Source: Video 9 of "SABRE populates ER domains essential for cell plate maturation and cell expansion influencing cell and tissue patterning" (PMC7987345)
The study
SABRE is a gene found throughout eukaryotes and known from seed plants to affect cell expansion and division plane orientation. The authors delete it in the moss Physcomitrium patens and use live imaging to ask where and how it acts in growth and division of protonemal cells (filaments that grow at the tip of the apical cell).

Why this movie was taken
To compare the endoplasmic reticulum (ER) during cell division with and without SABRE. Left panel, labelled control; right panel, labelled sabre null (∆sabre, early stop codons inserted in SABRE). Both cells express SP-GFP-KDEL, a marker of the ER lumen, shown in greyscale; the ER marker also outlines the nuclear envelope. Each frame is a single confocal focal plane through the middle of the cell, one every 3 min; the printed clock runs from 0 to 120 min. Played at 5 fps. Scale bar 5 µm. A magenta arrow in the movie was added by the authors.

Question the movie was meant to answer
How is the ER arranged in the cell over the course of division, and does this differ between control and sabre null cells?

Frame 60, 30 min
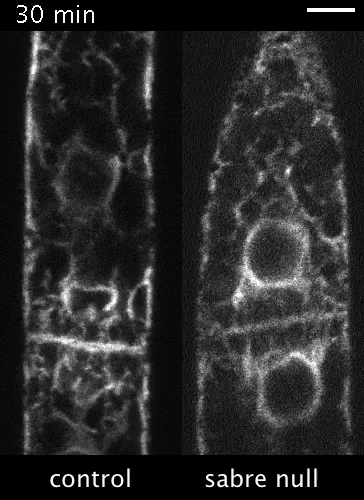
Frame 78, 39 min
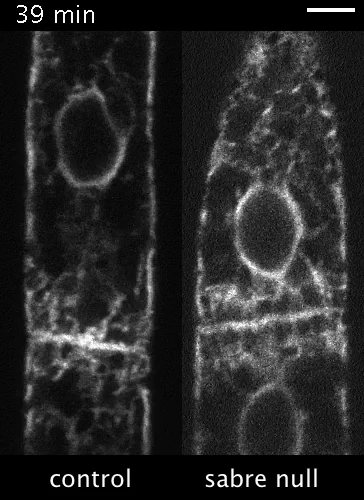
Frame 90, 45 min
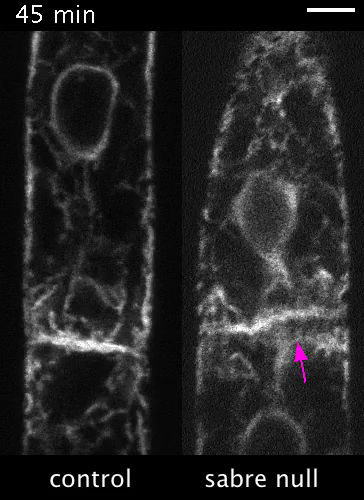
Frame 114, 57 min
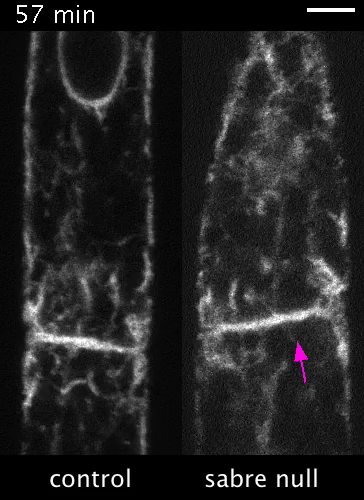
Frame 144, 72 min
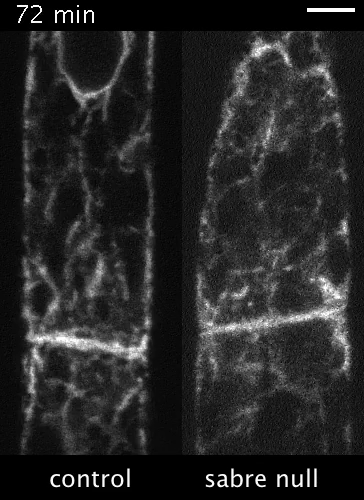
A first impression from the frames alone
Null division site buckles after the ER band already spans the cell, then straightens without losing its tilt. Frames: the band is straight but tilted at 39 min, kinked at 42, S-shaped and deepest near 48, and nearly straight by 57 min. The control band stays straight throughout. The bend begins as the fine striations beside the band give way to a coarse mesh, so shape is lost when the probable phragmoplast scaffold is lost and regained about 15 min later. Knowledge: young plates are soft until wall polymers such as callose accumulate. Inference: without SABRE there may be a window with neither phragmoplast support nor a stiff plate. The recovery is as informative as the bend, because it implies a delayed stiffening or tensioning step rather than an absent one. The authors marked this site; the order of events and the recovery deserve measurement.

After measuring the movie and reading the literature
Mutant's new cross-wall ER bends, then straightens
In 3 of 3 moss cells lacking SABRE that could be followed here, the sheet of endoplasmic reticulum along the new cross-wall bent for roughly 10-20 minutes and then straightened; the source paper already reports both the bend and the recovery.

What could not be tested comes first. No movie shows ER, plate membrane, microtubules and callose together in one null cell, so the cause of the bend is untested, and the one null cell stained for membrane and callose speaks against a soft plate.

What is seen is firm. When a moss filament cell divides, a layer of endoplasmic reticulum settles along the new cross-wall. In the Video 9 cell without SABRE this layer is straight though tilted, bends into a shallow S and straightens: 0.07 µm rms at 39 min, 0.30 at 48, 0.08 at 57, against 0.05-0.07 in the control from 42 to 54 min. The tilt remains. A second, noisier tracer finds the null bend but also gives false bends in the straight control.

It repeats in both null cells of Video 10, making 3 of 3 null cells; bends there last one or two ten-minute images, and the size in null 1 is uncertain because two ER strands lie close. The ER of 4 of 4 non-null cells stays near straight, apart from isolated readings up to 0.24 µm: one control each in Videos 9 and 10 and, in Video 7, one SABRE-tagged and one tubulin-tagged cell.

The paper already reports buckling in 31 of 31 null cells, fixed edges, and straightening 20-30 min later, shows Video 9 as Fig 6B and Video 10 in its supplement, and links buckling with delayed callose. Only a curvature trace is added.

The proposed mechanism is partly supported. Callose staining is delayed on average, and callose as a flattening agent has theoretical support. Early scaffold loss fits poorly: microtubules persist at least 50 min in 10 of 10 null cells, longer than control, though central clearance is possible. I could not confirm by measurement that striations vanish as bending starts; the index went the other way.

Video 13 adds caution. One control plate membrane starts bent, 0.32 µm, and straightens to 0.09 as aniline blue rises, while one null plate with late callose stays flat, 0.02-0.06 or 0.03-0.11 by another tracer. With one cell each, unaligned stages and an oblique control plate, this cannot overturn the authors' account. It shows that straightening occurs in wild type too, so recovery alone is not evidence of a SABRE-specific delayed stiffening. ER-only buckling and pulls or pushes from nuclei and vacuoles remain open.

Conclusion: real, repeated and already reported. The useful test is plate membrane and ER imaged together.

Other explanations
1. ER-only buckling: ER folds while the plate membrane stays flat. For: 1 of 1 null membrane plate is flat although the authors saw ER buckling in 31 of 31 other null cells. Against: different cell and dye, stages not aligned; a thin bright band probably follows the plate. About 25%; untested in one cell.
2. Mechanical pull or push from nuclei, ER strands or vacuoles. For: strands from both nuclei reach the mid-plate at 42-51 min and dark, vacuole-like areas lie beside it; a nucleus is very close in Video 10 null 1. Against: in Video 10 null 2 both nuclei are well clear. About 20% as sole cause; no force was measured.
3. Out-of-plane shift of a tilted sheet. For: single focal plane. Against: same sequence in 3 of 3 null cells, tilt kept, and the authors report fixed edges. About 5%.
4. Normal plate flattening, as a component rather than a full rival. For: 1 of 1 wild-type plate in Video 13 begins bent and straightens over about 25 min. Against: that plate is steeply oblique, and the ER of 4 of 4 non-null cells stays near straight. It could supply the recovery step, not the null ER bend.

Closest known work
PMC7987345 (opened, source): nearest. Same bend, recovery and callose link, in 31 null cells. Left as new: only a curvature trace, and the remark that the one wild-type membrane plate shown is bent and straightens while the one null plate is flat.
PMC8825336 (opened, passages): model in which a spreading force, to which callose contributes, flattens the plate network into a sheet; same principle, but not SABRE or ER and at nanometre scale.
PMC7866812 (opened, passages): katanin mutant with persistent phragmoplast microtubules, low callose and faulty plates; fixed cells, no ER bend or recovery in the passages read.
PMC10360171 (abstract only): ER and plate dynamics in maize; no buckling in the abstract.
PMC4171706 (abstract only): myosin VIII and actin guide moss phragmoplasts; guidance, not plate shape recovery.

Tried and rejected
Stripe-orientation index for phragmoplast striations: rose while striations visibly gave way, so it gives no support to the claimed timing. Column Gaussian tracer: gives false bends in the straight control. First traces of the Video 10 control and both Video 7 rows missed the plate; redone with the line on the plate. In that redo, non-null outliers are: Video 7 MT/ER 0.24 µm rms at about 7 min, a faint early band; Video 7 SAB/ER 0.14 (S -0.10) at about 16 min; Video 10 control 0.16 at 170 and 0.11 at 190 min. Each lasts one sampled image or occurs late and dim. Video 13 control panel is blank after about 1540 s and later values are ignored. Video 8 sampled at three frames; Video 14 too coarse. Videos 4 and 12 were not opened: the five-movie limit was used.

